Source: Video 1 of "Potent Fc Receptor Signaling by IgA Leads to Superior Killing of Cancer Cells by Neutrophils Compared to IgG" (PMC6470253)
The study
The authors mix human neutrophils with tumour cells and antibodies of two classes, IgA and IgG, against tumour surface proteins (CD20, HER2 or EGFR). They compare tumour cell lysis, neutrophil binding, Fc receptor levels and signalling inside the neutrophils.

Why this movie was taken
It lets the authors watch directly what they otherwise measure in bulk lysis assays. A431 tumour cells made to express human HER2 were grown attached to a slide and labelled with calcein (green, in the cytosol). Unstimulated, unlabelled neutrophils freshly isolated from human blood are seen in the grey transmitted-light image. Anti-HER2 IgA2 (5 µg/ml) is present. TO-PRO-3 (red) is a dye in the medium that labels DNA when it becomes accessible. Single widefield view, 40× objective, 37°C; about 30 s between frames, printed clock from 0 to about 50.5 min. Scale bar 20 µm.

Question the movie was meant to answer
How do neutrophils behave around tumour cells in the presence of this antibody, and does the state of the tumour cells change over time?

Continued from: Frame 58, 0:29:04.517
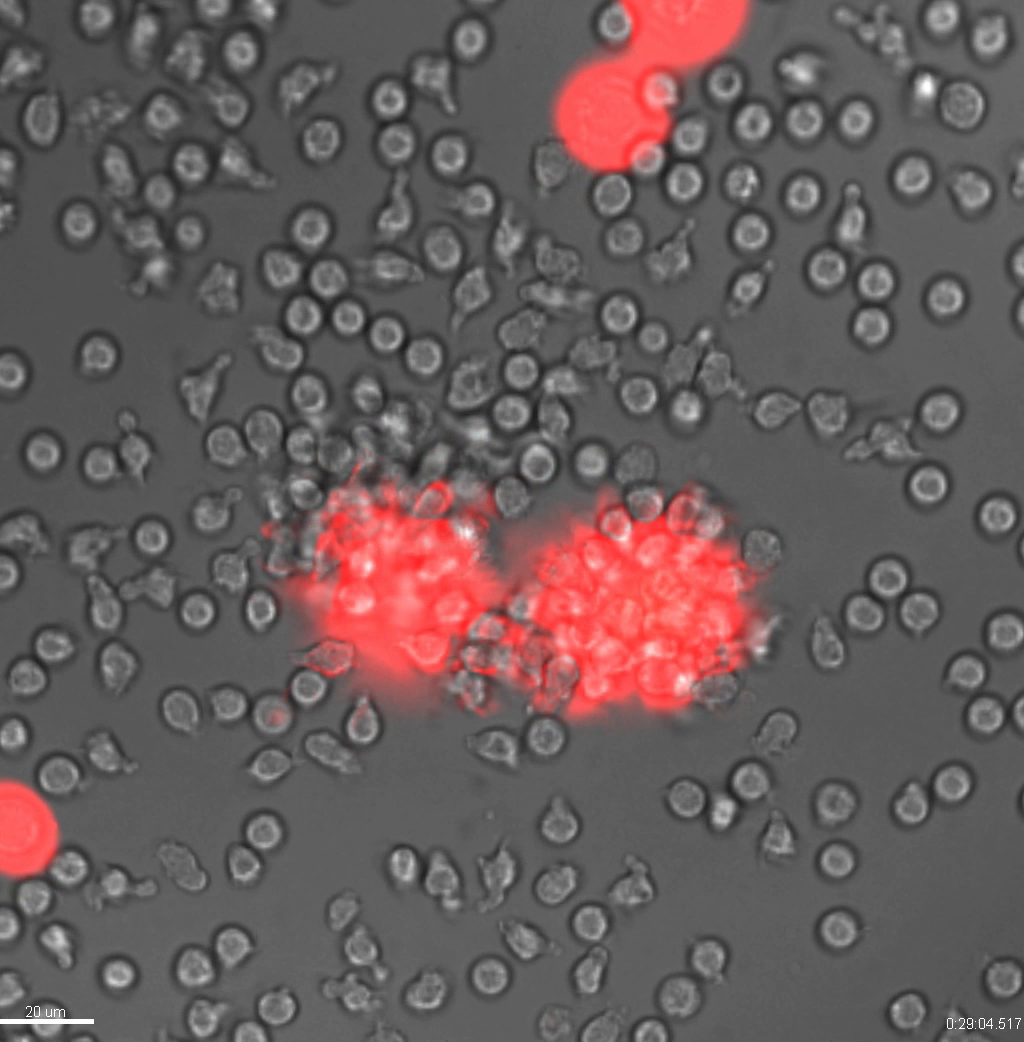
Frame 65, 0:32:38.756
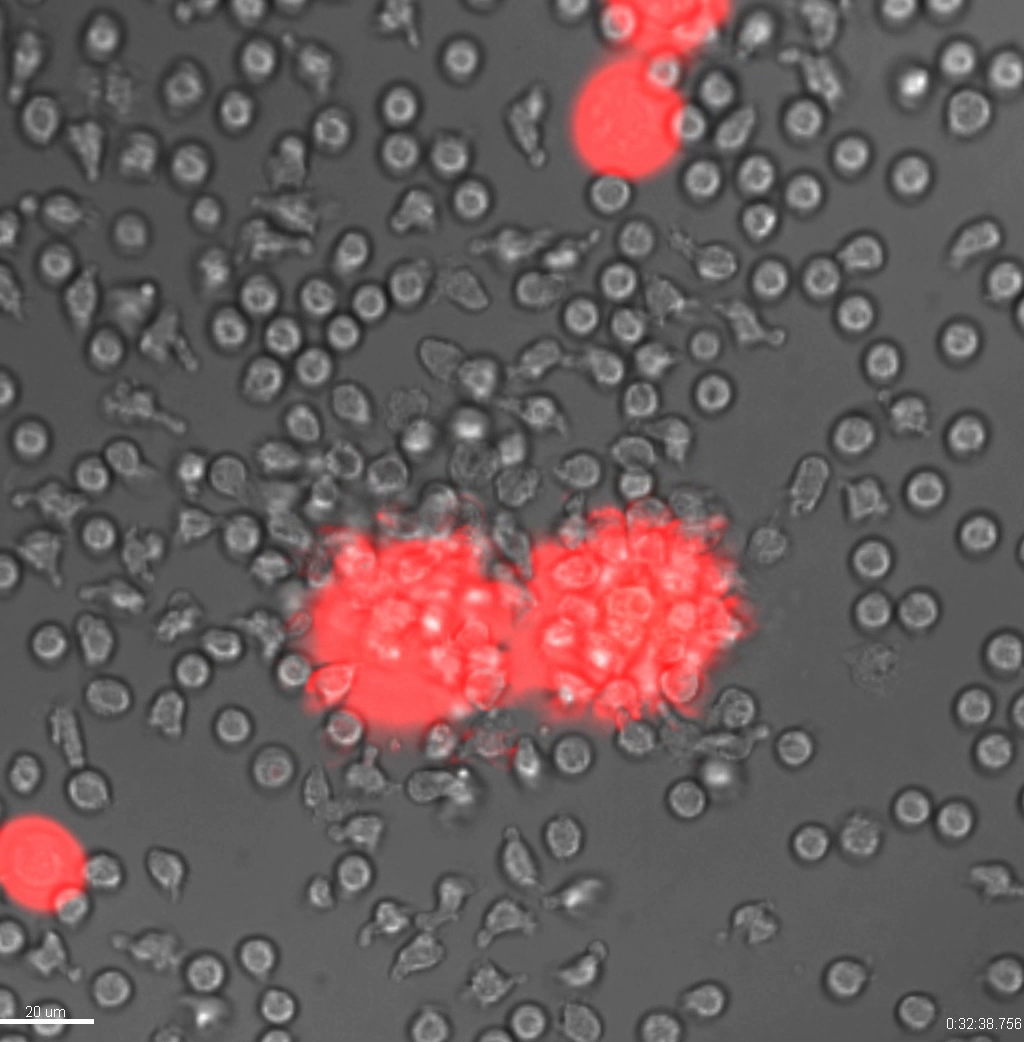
The separation between the two remains proves reversible, which favours shifting pulls within the swarm over a final tearing apart. The gap first widens, as the first cell's remains move another 3-4 µm away by about 30:36, with DNA-streaked neutrophils clustered in its lower part. Those neutrophils then leave the gap, and the first cell's remains come back some 7 µm toward the second until the two DNA masses meet again by about 32:08. Crawling neutrophils probably tug the sticky chromatin one way and then another, while stretched DNA recoils when grip is lost.

The first cell's exposed DNA also broadens slightly, to nearly 50 µm, and bulges into a smooth, hazy lobe where few neutrophils overlie it. The second cell's DNA hardly spreads further, so its rapid expansion seems over. Both masses stay packed with neutrophils whose outlines remain intact.

Several neutrophils now cover the dead cell at the field edge, whose TO-PRO-3 looks patchier, while its less covered partner stays smooth. Neutrophils may therefore begin working on corpses that they initially left mostly alone.

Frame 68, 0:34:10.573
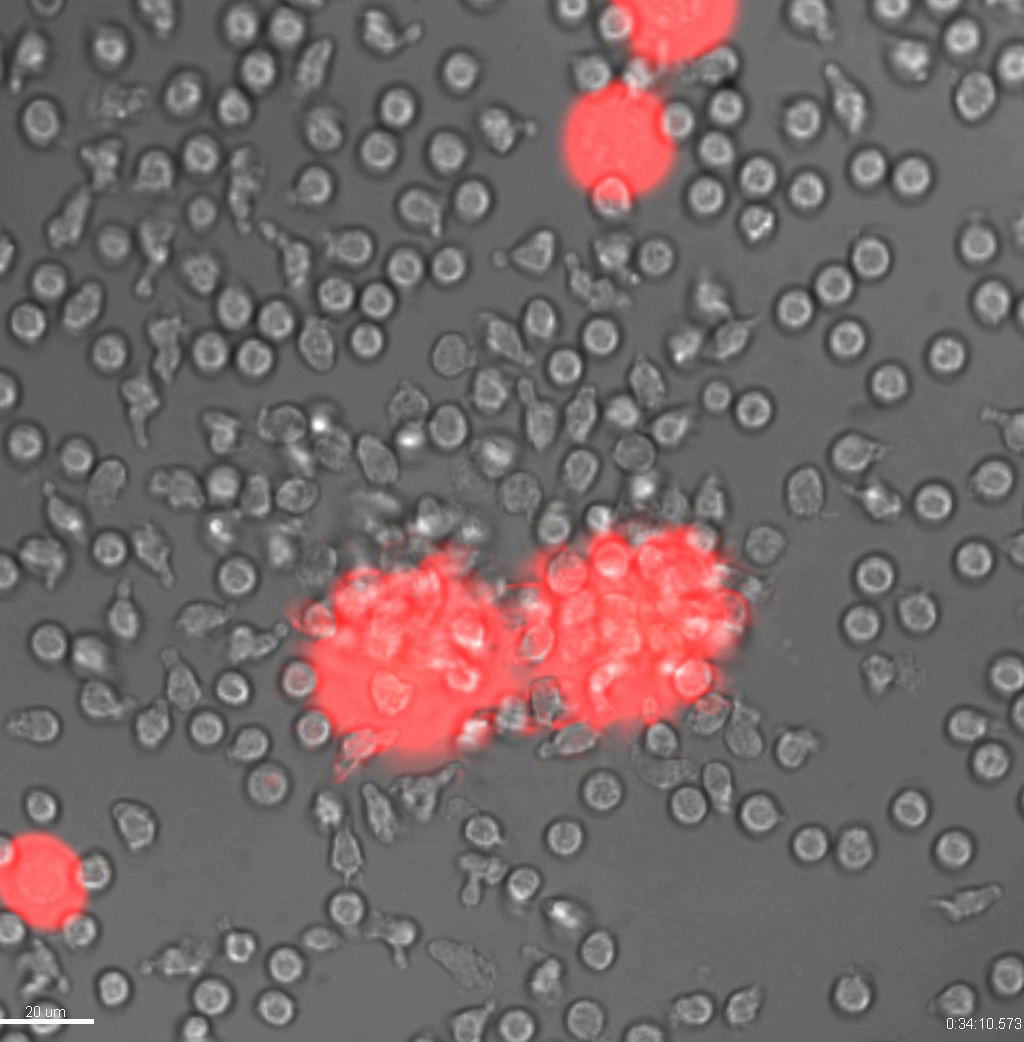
The two DNA masses repeat their parting and rejoining, now within about a minute, so they behave like a tethered, deformable gel being worked by the swarm. By about 33:09 the first cell's remains have swung some 4 µm away and the second cell's lobe has pulled out of the gap, leaving DNA-streaked neutrophils between them. By 33:40 the remains have swung back and the masses touch again; at 34:10 they still meet through a narrow, frayed junction. Such quick reversals fit competing neutrophil pulls plus recoil of stretched chromatin better than continued swelling, and neither mass grows clearly.

The first cell's remains also settle about 5 µm away from the swarm above them. At their far edge, TO-PRO-3 strands run out from the mass along the surface of an elongated neutrophil, as they would if it were pulling DNA out, although DNA stuck to a passing cell would look similar.

The dead cell at the field edge looks smooth again, and its partner separates from it intact. Its earlier patchiness therefore probably came from overlying neutrophils rather than DNA breakdown, weakening my suggestion that they had begun working on it.

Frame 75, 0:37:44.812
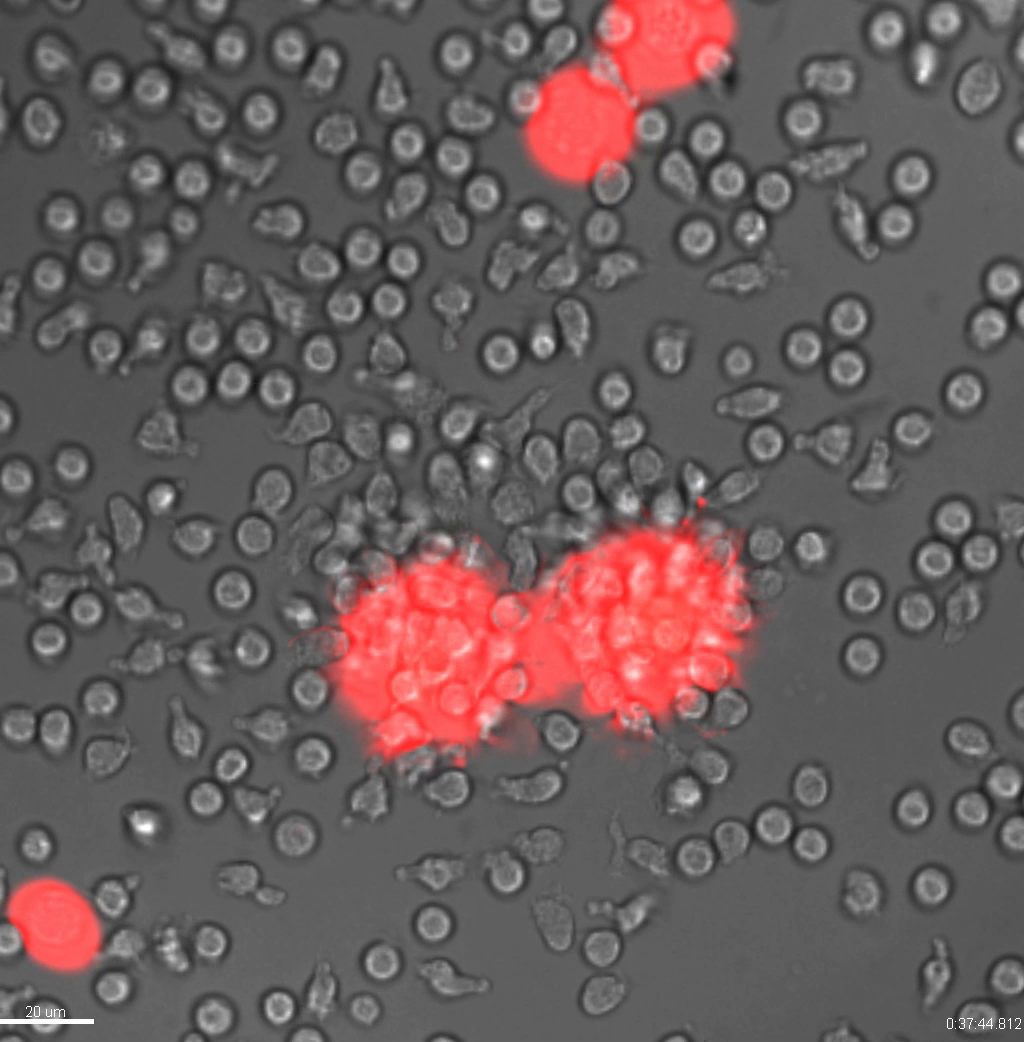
The joined DNA now holds together instead of parting again: a continuous TO-PRO-3 bridge forms within half a minute and persists for about three minutes, though neutrophils working into its upper notch keep changing its shape. Probably the swarm's pulls have become more balanced while sticky chromatin from the two cells has tangled.

The first cell's outer margin moves inward by about 5 µm, mostly early, making its mass slightly more compact. Its smooth lower lobe stays largely bare until about 37:14, then is mostly covered by neutrophils half a minute later. Inward crawling or shifting of the mass under them could explain this. The second mass hardly changes in size, though a small DNA bead appears just outside its upper edge around 35:12 and stays there, perhaps tethered or held by a neutrophil.

The two drifting dead cells touch again but keep smooth outlines, so contact with a few neutrophils still does not scatter their DNA.

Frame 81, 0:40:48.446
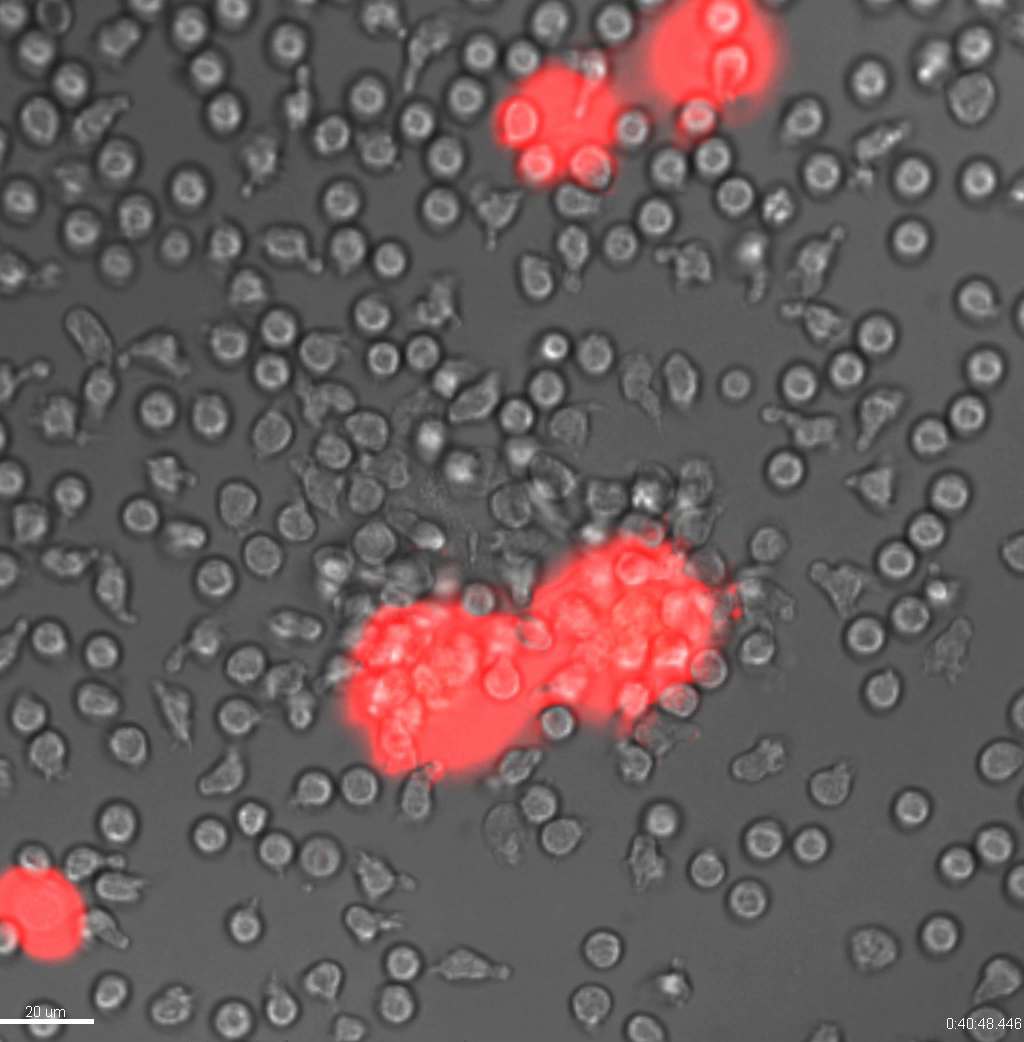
The joined DNA now draws together into one more compact mass instead of parting. Its overall length shortens from about 90 to 80 µm, the bridge persists, and fraying edge strands are fewer by the end. Probably tangled, stretched chromatin is recoiling, while neutrophils on top pull inward.

The first cell's smooth lower lobe is exposed again by about 39:16, so its covering by neutrophils was brief. The whole of this mass then slides roughly 8 µm away from the adjoining swarm, mainly in the last minute and a half, and leaves much of that swarm behind. Grip on that side has probably loosened, although many neutrophils stay on the DNA and look whole.

More neutrophils also reach the drifting dead cells. By about 39:20 a few elongated ones abut the lone corpse near the opposite field edge. On the dead pair, several neutrophils indent one corpse, and from about 38:15 TO-PRO-3 traces the outlines of some of them; they may carry a little of its DNA, or simply bend its light. Around 40:17 the pair draws apart, and the partner's outline turns hazy. This partly revives my suggestion that neutrophils begin working on these corpses, though defocus could explain the haze and overlying cells the scalloping.

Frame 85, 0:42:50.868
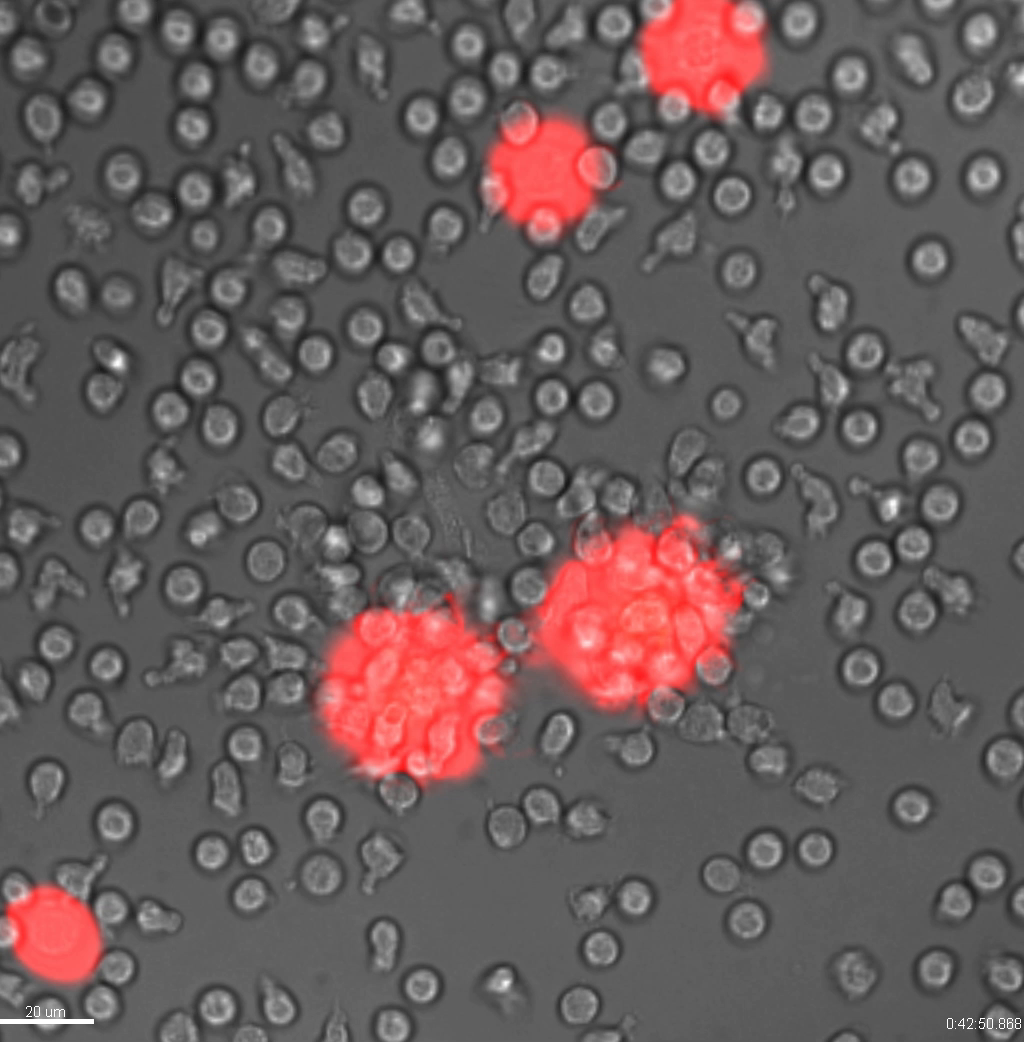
The tangled DNA of the two killed cells gives way again, so the bridge I took to be stabilising was only a longer-lived contact. The second cell's mass first shifts about 5 µm outward by 41:19. The bridge narrows beside a wedged neutrophil by about 41:50 and opens over the next half-minute, as the first cell's mass moves about 5 µm the other way and draws in its smooth lobe, leaving a rounder body about 40 µm across and densely covered by neutrophils. By the end the gap is a few micrometres wide, crossed only by faint TO-PRO-3 strands. Opposing neutrophil pulls probably broke the weak junction, and recoil of released chromatin would explain the rounding. Fine strands among neutrophils at the second cell's upper edge again suggest traction.

The drifting dead pair touches and parts once more. Both corpses now have smooth, sharp outlines, so the earlier haze was probably defocus and the indentations overlying neutrophils. This weakens my revived suggestion that neutrophils were breaking them down.

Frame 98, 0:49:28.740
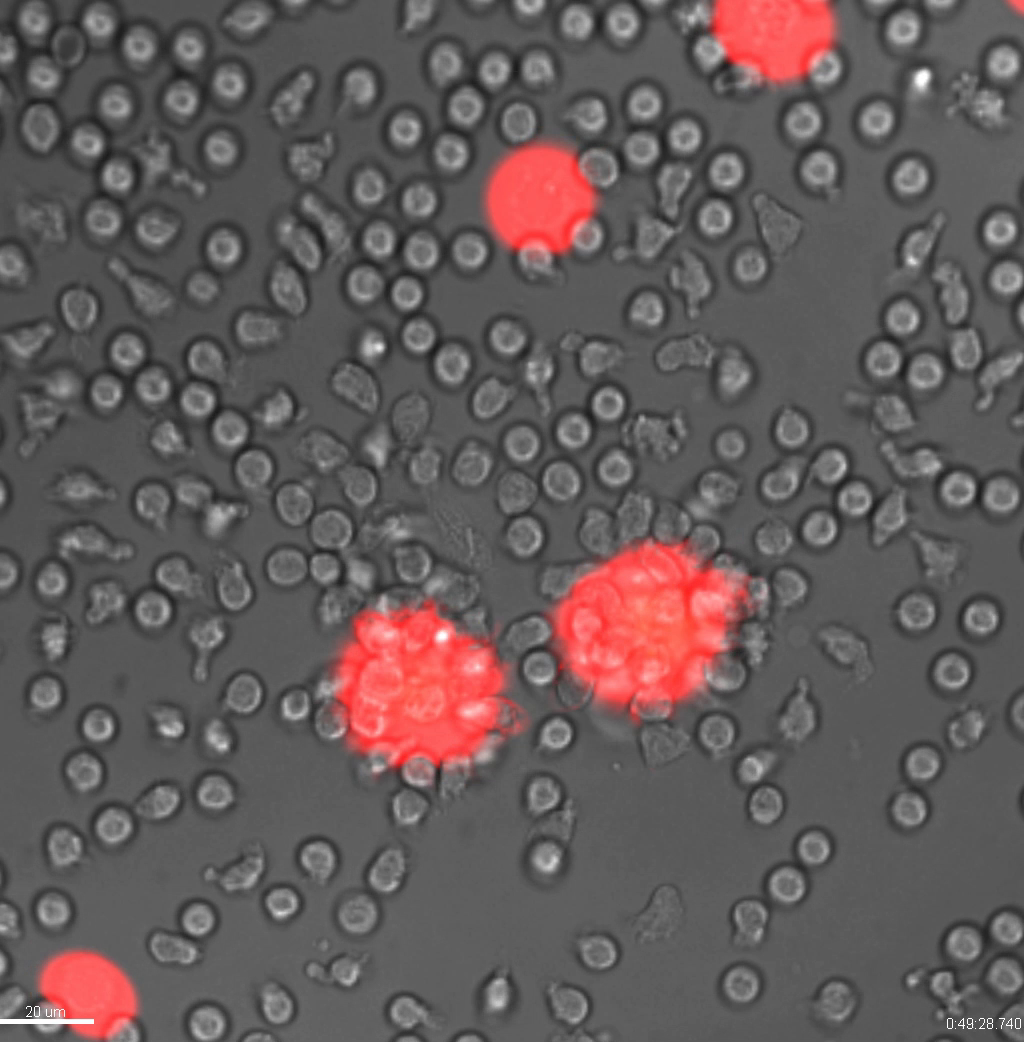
The DNA masses of the two killed cells stay mostly apart and contract slightly, each losing about 3-4 µm in width. The last clear contact, a faint bridge at about 43:20, is gone half a minute later. The gap then varies between about 5 and 12 µm, with whole neutrophils sitting in it. Thin TO-PRO-3 strands or haze still reach across now and then, around 45:00 and again through its upper part around 48:27, but contact is not restored and the gap ends about 11 µm wide. Recoil of stretched chromatin and neutrophils packing inward probably explain the compaction; DNA digestion could contribute, though staining stays strong.

Neutrophils remain crowded on both remains about 25-30 minutes after lysis, most with intact outlines, so they have neither dispersed nor visibly cleared the DNA.

The drifting pair separates, one corpse leaving the field for a while before returning at its edge. Both remain smooth, and the one that stays in view loses part of its sparse neutrophil cover, further weakening the idea that neutrophils were dismantling it. A fibrous patch near the former lamellae is probably material that the tumour cells left as they retracted.

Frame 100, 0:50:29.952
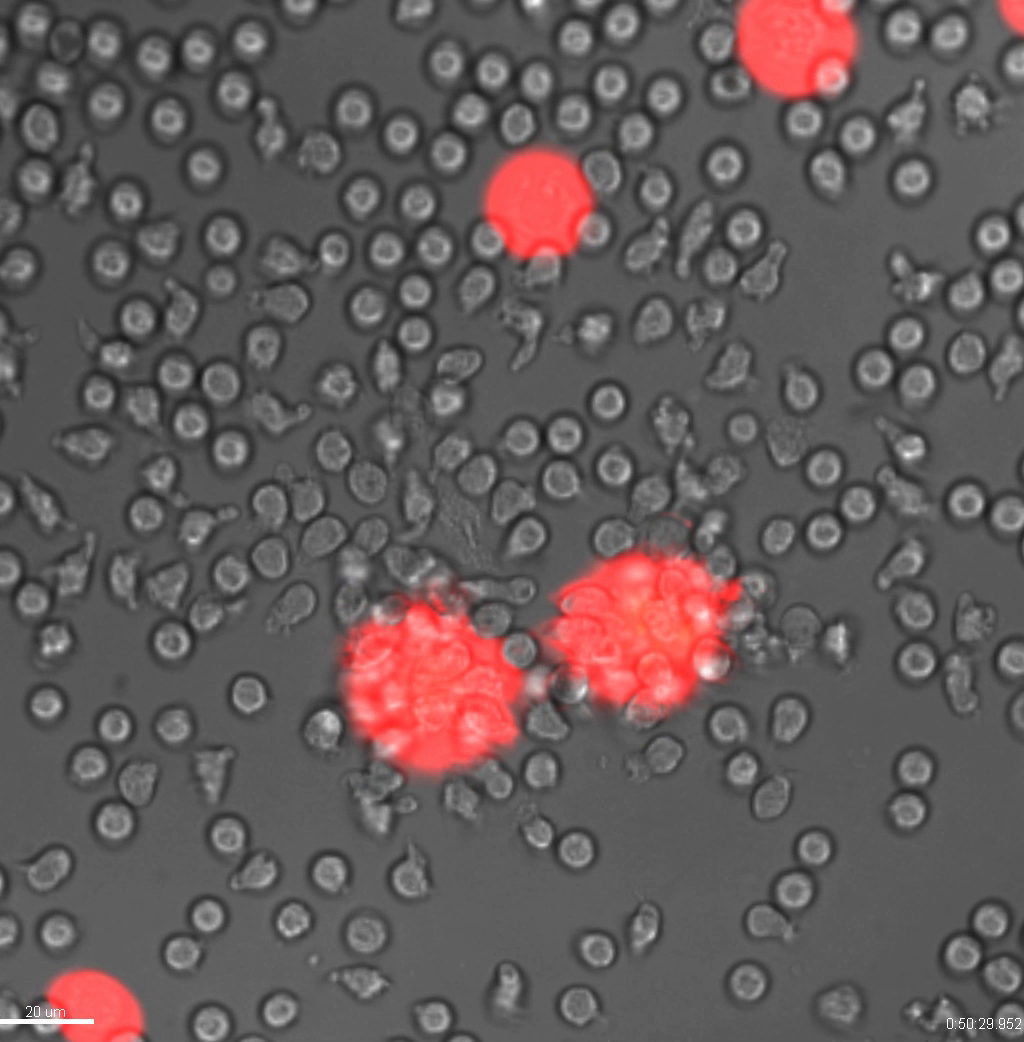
The neutrophils keep working the DNA of the two killed tumour cells as the movie ends, but on a small scale. The gap between the masses narrows from about 11 to 7 µm as the second cell's DNA tapers toward the first in short points, yet neutrophils still sit between them and no clear bridge re-forms. Over the second cell's upper edge, a thin TO-PRO-3 strand now arcs around a neutrophil, again suggesting traction on sticky chromatin. The first cell's smooth lower lobe is exposed once more, with neutrophils just off its margin. Both masses keep their size and strong staining, so the earlier slight contraction has not continued and clearance is not visible.

The neutrophils thus stay crowded on their targets half an hour after lysis, mostly whole, while the drifting corpses remain smooth with only a few attached. Across the movie, swarming preceded retraction, abrupt calcein loss and then DNA exposure. That order fits neutrophil-mediated killing. In the study's companion movie with anti-HER2 IgG1, a pair of targets stays spread and keeps its calcein for the same time with no neutrophil ring, so neutrophils and time in the microscope do not suffice; crediting IgA itself still needs antibody-free and FcαRI-blocked controls.

